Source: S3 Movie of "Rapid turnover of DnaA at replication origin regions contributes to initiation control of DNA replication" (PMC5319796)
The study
The authors use photobleaching recovery and single-molecule tracking in living bacteria to study how the initiator protein DnaA behaves on the chromosome, and how its regulators affect this.

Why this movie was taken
It is one of the example single-molecule recordings of YFP-DnaA in live, growing Bacillus subtilis. Grey signal is YFP fluorescence. For tracking, the text describes a strain that keeps its normal dnaA gene and makes a little YFP-DnaA from a second site (amyE, 0.01% xylose); the caption does not name the strain, so this is likely but not certain. Cells were lit continuously at 514 nm, and tracking was done after most of the fluorophores had bleached. Single panel, strongly enlarged; camera pixels are 100 nm. The green outlines are not explained in the caption but are presumably cell borders; two are drawn, although the caption mentions one cell. Frames are 41 ms apart (12 frames, about 0.45 s), played slowed at 10 frames/s. No scale bar or clock.

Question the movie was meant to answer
Where in the cell is the YFP-DnaA signal in each frame, and does its position change, and if so by how much?

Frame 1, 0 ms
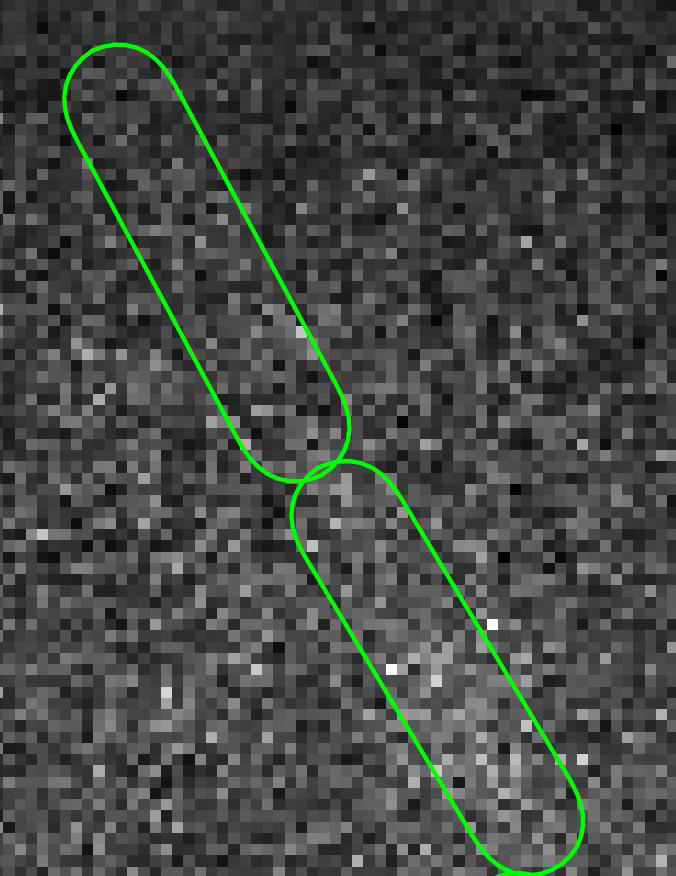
DnaA is the AAA+ ATPase that starts chromosome replication in *Bacillus subtilis*. From other work, ATP-bound DnaA assembles on DnaA-boxes at oriC and opens the duplex, and it also binds sites elsewhere on the chromosome. YabA and SirA restrain it, and Soj can inhibit or promote initiation depending on its nucleotide state; one model has YabA tethering DnaA to the replisome clamp (PMC5295017). This recording follows how single DnaA molecules move. A bound one should move little more than the nucleoid locus it sits on. Freely diffusing DnaA has been put at about 0.5 µm²/s (PMC6200787), so it should step roughly 0.3 µm per 41 ms frame and still look like a soft spot. Bleaching most of the YFP leaves few enough emitters to follow singly.

Two rods, each roughly 4 µm long and 1 µm wide if the outlines mark their borders, lie end to end, probably as sisters in a chain. Neither holds a convincing single molecule yet: the isolated bright pixels are smaller than a single fluorophore's blurred image, so they are probably camera noise. The lower cell is faintly and diffusely brighter, mostly in the half away from the junction, which could be mobile YFP-DnaA, remaining unbleached protein or autofluorescence. The upper cell is near background. Unlabelled native DnaA, if this is the tracking strain, is invisible throughout.

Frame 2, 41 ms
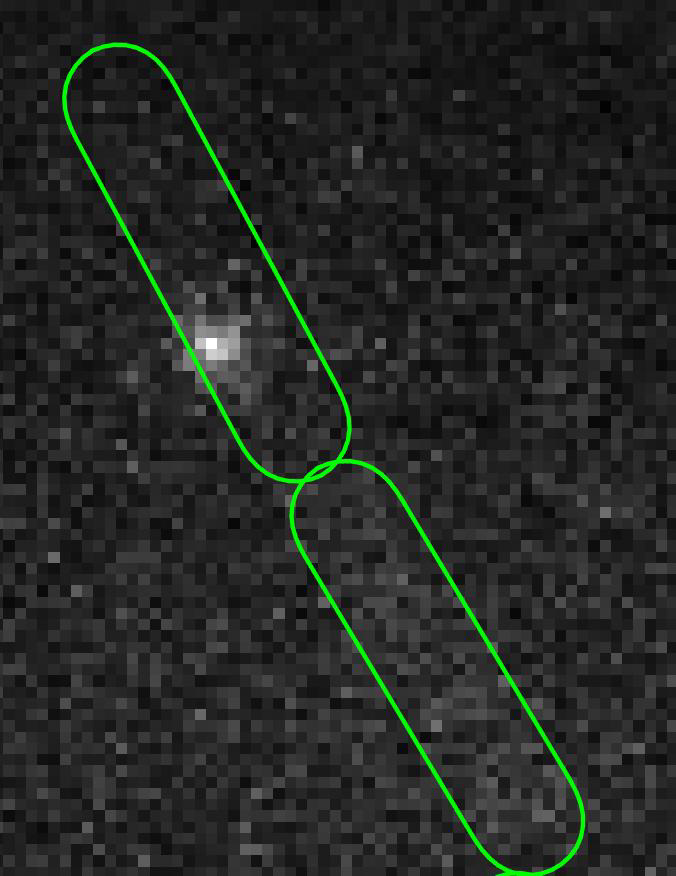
A YFP-DnaA molecule, or possibly a few together, becomes visible in the upper cell and moves little during this exposure. Its light forms a rounded spot about 0.4 µm wide at half height, and the site held no measurable signal one frame earlier. Binding to the chromosome is possible, but one compact image does not show it: companion recordings of mobile YFP-DnaA at the same frame interval also contain spots of 0.3-0.4 µm. Bound and mobile molecules should separate by how far they step between frames.

The spot lies about 1.4 µm from the junction pole, a third of the way along the cell, and 0.3 µm off the long axis. Without an origin or nucleoid marker, oriC cannot be told from other DnaA sites. Its sudden appearance probably reflects YFP leaving a dark state, but a molecule entering focus would look similar.

The lower cell keeps its weak haze; the darker surroundings reflect display rescaling, not protein loss.

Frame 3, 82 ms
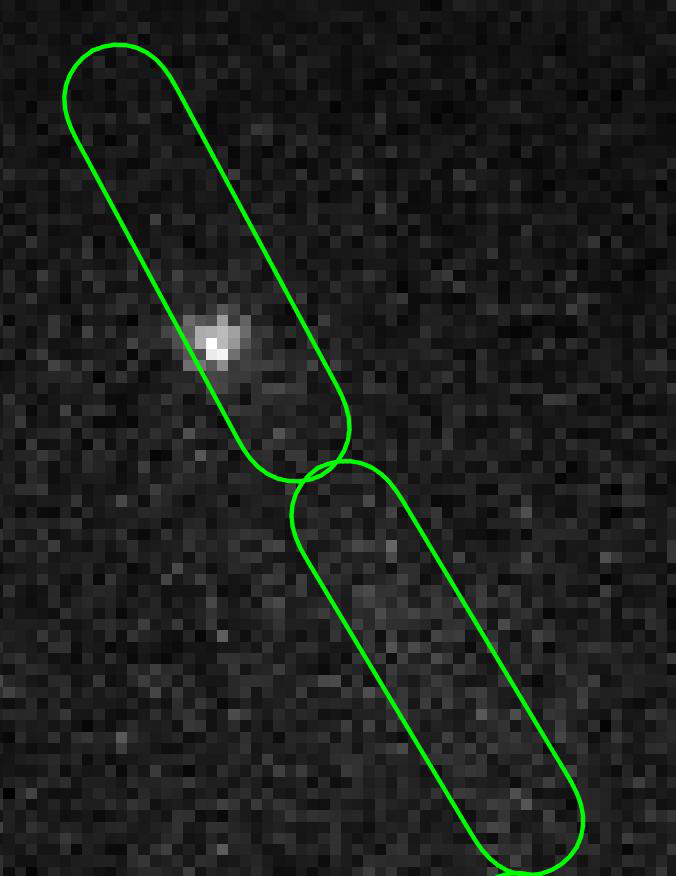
The YFP-DnaA molecule in the upper cell stays where it was, as expected if it is held on the chromosome. Between the two exposures its centre shifts by about 0.04 µm, close to localisation error. Freely diffusing DnaA, at about 0.5 µm²/s (PMC6200787), would typically step 0.2-0.3 µm in 41 ms, and companion recordings of mobile YFP-DnaA include steps of that size. Immobility across two frames therefore favours binding, though one small step can also occur by chance and cannot give a residence time, and attachment to something other than DNA is not excluded.

The spot keeps nearly the same width and its light rises by about a quarter. The molecule may have lit up a little after the previous exposure began, but YFP brightness also fluctuates. This does not tell recovery from a dark state apart from capture out of the mobile pool.

The lower cell still shows only weak haze and no bound molecule.

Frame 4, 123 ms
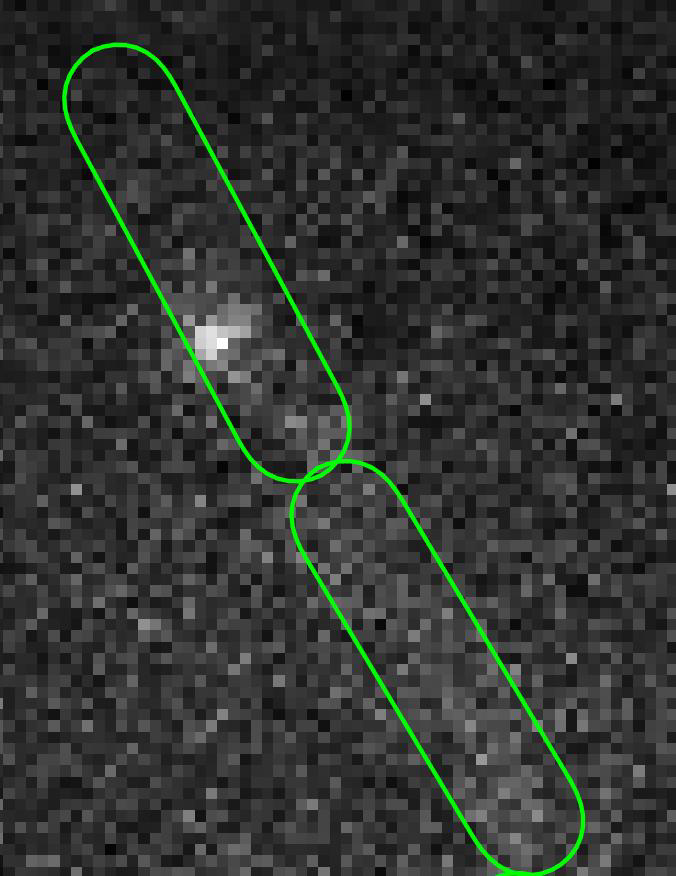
The YFP-DnaA molecule in the upper cell is still held in the same place, now in a third consecutive exposure. Its centre has shifted by about 0.04 µm, leaving it roughly 0.06 µm from where it appeared. That fits a protein bound to a chromosomal site, jiggling with the DNA or within localisation error, and sets a minimum dwell of about 80 ms.

The molecule delivers about a third fewer photons relative to the camera noise: noise looks brighter across the whole field, as expected if each frame is scaled to its own peak. Its light is also spread somewhat across the cell's width. YFP may have blinked for part of the exposure, or the molecule may have been briefly mobile.

Weak light near the junction pole, well apart from the bound molecule, is slightly stronger than before. It could be a second, mobile YFP-DnaA, but the rise is still small.

The lower cell's brighter haze is this scaling; it still shows no bound molecule.

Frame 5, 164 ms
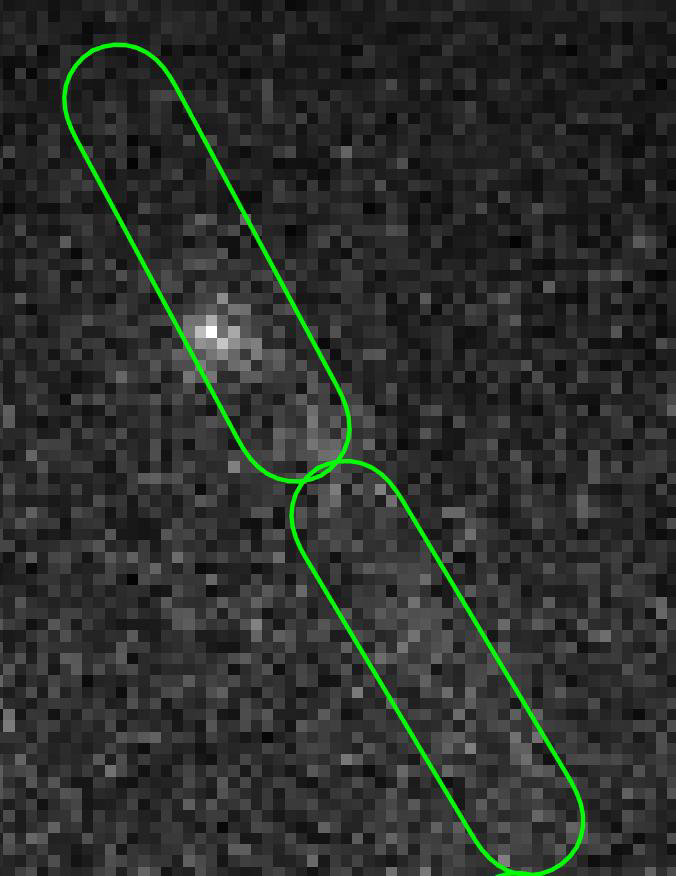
A faint, spread-out patch of YFP-DnaA light strengthens just inside the junction pole of the upper cell, about 1 µm from the held molecule. It is well above noise and carries roughly a quarter of that molecule's light. A second, probably mobile, YFP-DnaA that emitted for only part of the exposure would look like this, though it never sharpens into a spot that could be placed.

The first YFP-DnaA molecule stays held in the same neighbourhood for a fourth exposure, raising the minimum dwell to about 120 ms. Its centre steps by about 0.02 µm and is now roughly 0.08 µm from where it appeared, a slow creep away from the junction pole that is far short of free diffusion. Attachment to the chromosome, which itself moves a little, remains the best reading.

The held molecule stays as dim as in the previous frame and its image is broad, about 0.45 µm wide at half height. Photon noise, blinking or small movements within the exposure could each contribute.

The lower cell again shows only diffuse haze, with no bound molecule.

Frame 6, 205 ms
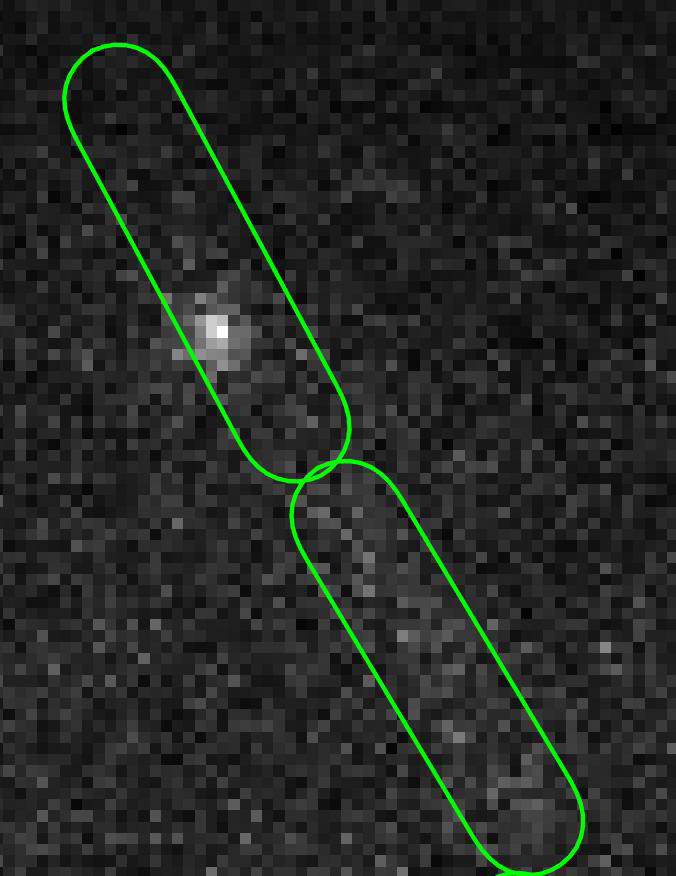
The YFP-DnaA molecule in the upper cell is still held in a fifth consecutive exposure, so its minimum dwell rises to about 160 ms. Its centre shifts by about 0.03 µm, again away from the junction pole. Four such steps in the same direction have carried it roughly 0.1 µm. That is more than localisation error, but a DNA-bound protein can do this as its locus wanders: bound Spo0J in this species, at about 0.02 µm²/s (PMC6200787), would step some 0.06 µm per frame. Free DnaA would have explored several times that distance.

The molecule brightens again and its image narrows somewhat, as expected if YFP stayed on for more of the exposure.

The patch near the junction pole falls back to about its earlier weak level. The second YFP-DnaA suggested there probably went dark or spread out, without having settled into a spot.

The lower cell has a few scattered brighter pixels near the junction and diffuse haze along its length, but no compact spot that would mark a bound molecule.

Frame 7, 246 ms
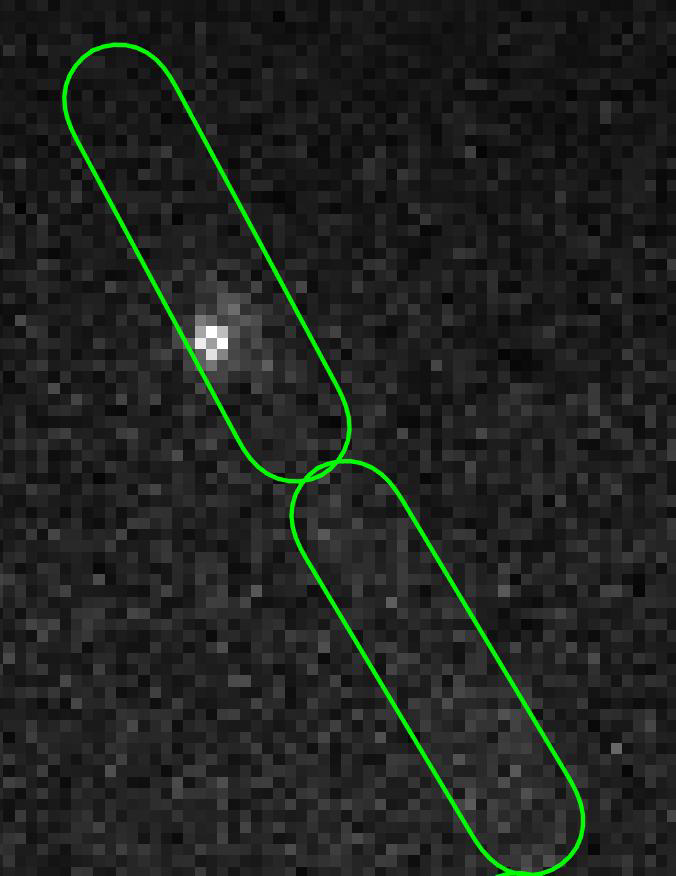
The YFP-DnaA molecule in the upper cell is still confined to the same neighbourhood in a sixth consecutive exposure, so its minimum dwell rises to about 200 ms. Its centre has moved roughly 0.06 µm toward the nearer cell side and the junction pole. This is the largest step so far, but still far short of free diffusion, and it takes back about half of the slow creep away from that pole. A reversal fits a chromosomal site wandering with its protein; a short slide along DNA or a hop to a nearby site is possible, though one step cannot separate these. The dim centre among four bright pixels is finer than the optical blur, so it is not a real ring and makes the measured step less certain.

The image is the narrowest so far, about 0.3 µm at half height, as expected of a molecule that hardly moved during the exposure. Faint light remains on the side toward the cell midline. It may mark where the molecule spent part of this exposure, or a second, mobile DnaA.

The lower cell's bright pixels near the junction have not persisted, which suggests noise, and only weak haze remains.

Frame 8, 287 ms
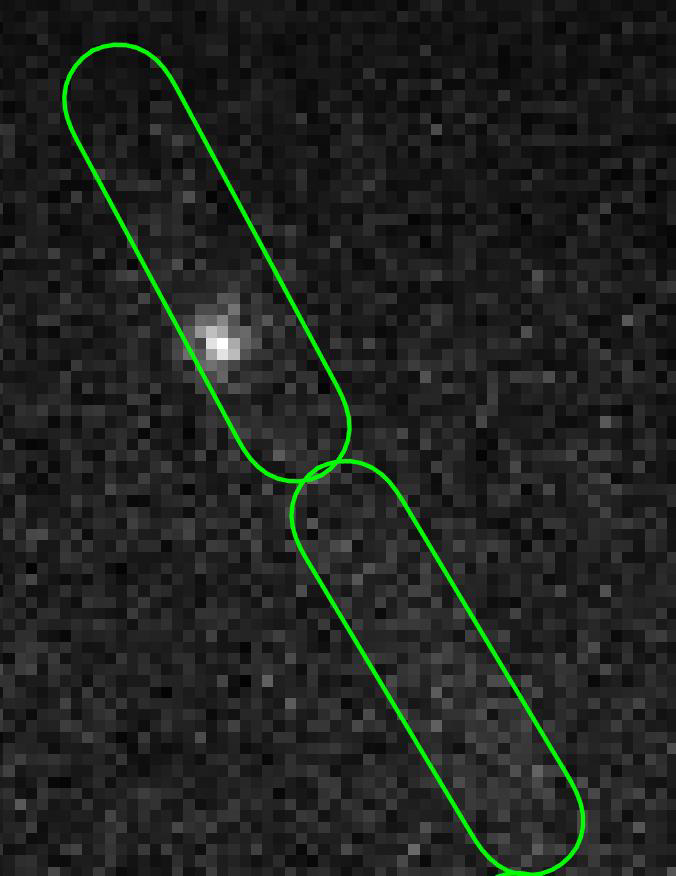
The YFP-DnaA molecule in the upper cell stays held in the same neighbourhood for a seventh consecutive exposure, raising its minimum dwell to about 240 ms. Its centre moves about 0.06 µm, back toward the cell midline and a little closer to the junction pole. It is again roughly 1.4 µm from that pole, close to where it first appeared, so the earlier creep the other way has been undone. Small steps that wander and return fit a DNA-bound protein jiggling with its locus, plus localisation error, and give no particular support to the slide or hop I raised earlier.

The core again has a single peak, which supports reading the dim centre before as noise or a display effect. Fainter light lies slightly more toward the midline and far pole, but the difference is close to noise. A second DnaA nearby could produce it, as could brief excursions of this one.

The lower cell keeps only diffuse haze, with no bound molecule.

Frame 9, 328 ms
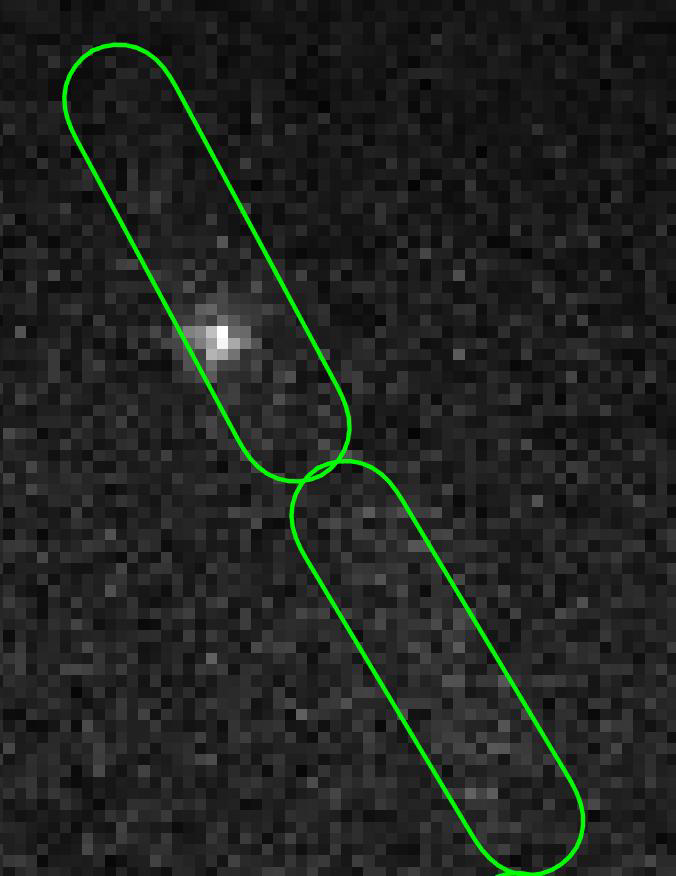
The YFP-DnaA molecule in the upper cell remains held at its site for an eighth consecutive exposure, bringing the minimum dwell to about 290 ms. Its centre shifts by only about 0.03 µm, away from the junction pole and within localisation error. Its small steps still largely cancel, so confinement by a chromosomal site remains the best reading. The dwell is only a lower limit, because binding began at an unknown time and bleaching could end the record before DnaA lets go.

The molecule is about as bright as in the last two exposures and its image is as compact, with no drop that would show one of two emitters bleaching. The faint surrounding light keeps about the same slight lean toward the far pole, still close to noise, so it neither supports nor excludes a second molecule nearby.

The lower cell's haze remains diffuse, and its scattered brighter pixels do not form a bound-molecule spot.

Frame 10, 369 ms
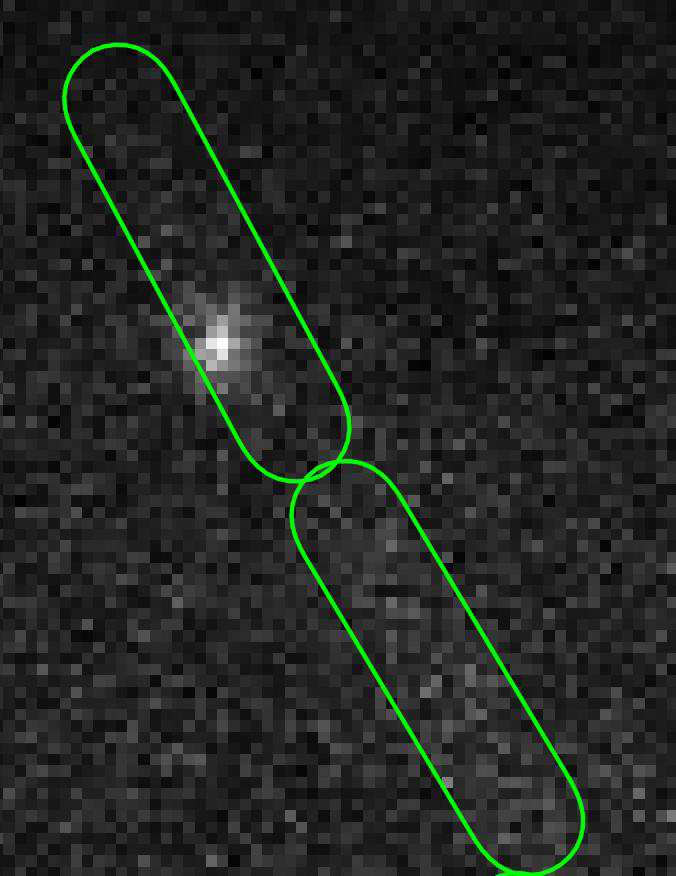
The YFP-DnaA molecule in the upper cell remains held near its site for a ninth consecutive exposure, so its minimum dwell rises to about 330 ms. Its centre shifts by about 0.05 µm, back toward the junction pole. This reverses the previous step, as expected for a protein confined by a chromosomal locus rather than travelling along the cell.

The light is somewhat less compact this time: faint light spreads around the core in every direction, slightly more toward the far pole, so the image is about 0.4-0.5 µm wide at half height. The molecule may have moved a little within the exposure, or a second DnaA may be passing nearby; photon noise could also contribute. Its total light is still as high as in any recent frame, so the YFP shows no sign of failing.

The lower cell still shows only diffuse haze, with no persistent spot.

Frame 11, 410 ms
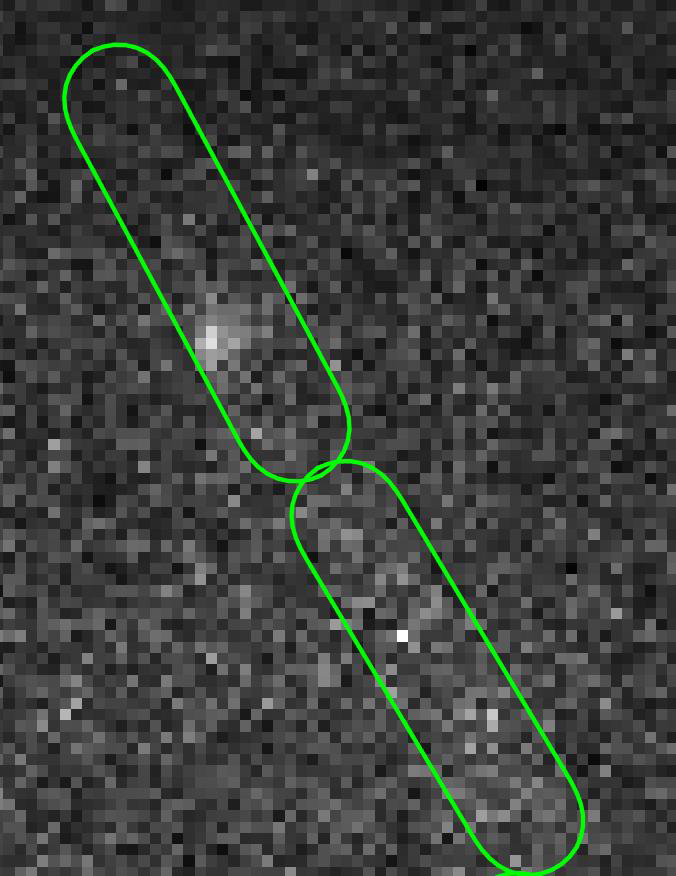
The YFP-DnaA molecule in the upper cell delivers only about two fifths of its previous light in this tenth exposure, so its visible record is probably ending. A weak but clear spot persists at the same site, about 0.06 µm from its last position. The missing light does not turn up elsewhere in the cell, as it should if DnaA had let go and diffused away while still fluorescent. The drop therefore fits YFP going dark, by bleaching or blinking, partway through the exposure under continuous illumination. If two molecules shared the site, one may have bleached.

The minimum dwell is therefore about 330-370 ms, spent within roughly 0.1 µm and without lasting travel.

The lower cell's haze looks brighter through display rescaling, and its brightest point is a single pixel, too sharp for a fluorophore.

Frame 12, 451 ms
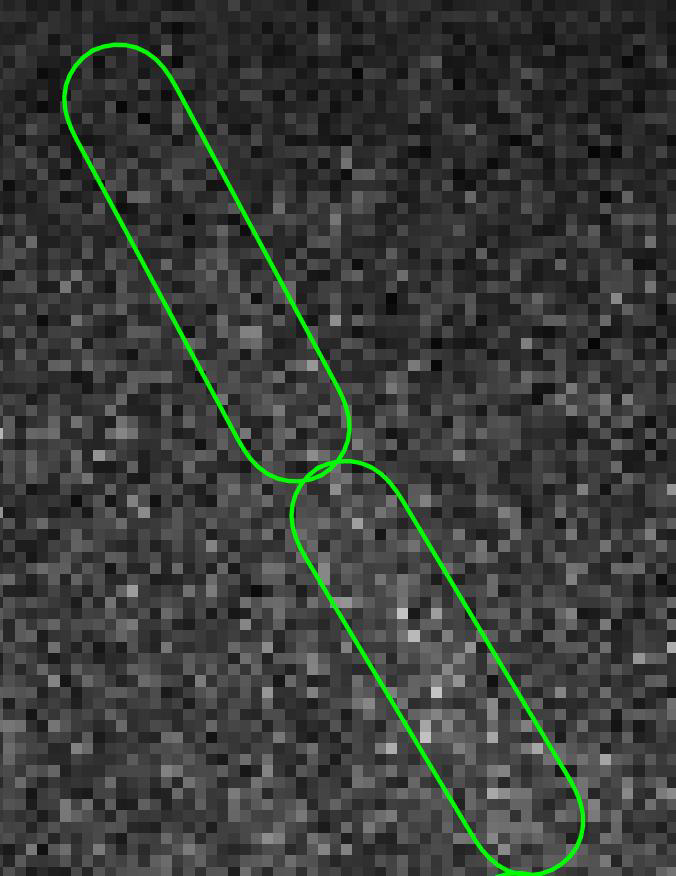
The YFP-DnaA molecule in the upper cell is no longer detectable, ending a record of ten consecutive exposures. Its former site is back at background. A weak pair of pixels about 0.3 µm away, toward the midline, is no brighter than scattered noise and is not evidence of a hop.

The fluorescence of the whole upper cell has also fallen back to its level before the molecule appeared. Release alone does not explain that, because a freely diffusing YFP-DnaA would keep adding its light somewhere in the cell, and companion recordings show mobile molecules still visible as spots. The YFP itself most likely went dark partway through the last exposure. Bleaching is the likeliest cause, with blinking possible; another YFP fusion in this species had a bleaching half-life of about 1.3 s (PMC6200787). Whether DnaA stayed on the DNA afterwards cannot be seen, so the visible dwell of about 330-370 ms is a lower limit on binding. Throughout, DnaA stayed within roughly 0.1 µm, behaviour best explained by attachment to the chromosome.

The lower cell shows haze and scattered bright pixels, but no convincing bound molecule.

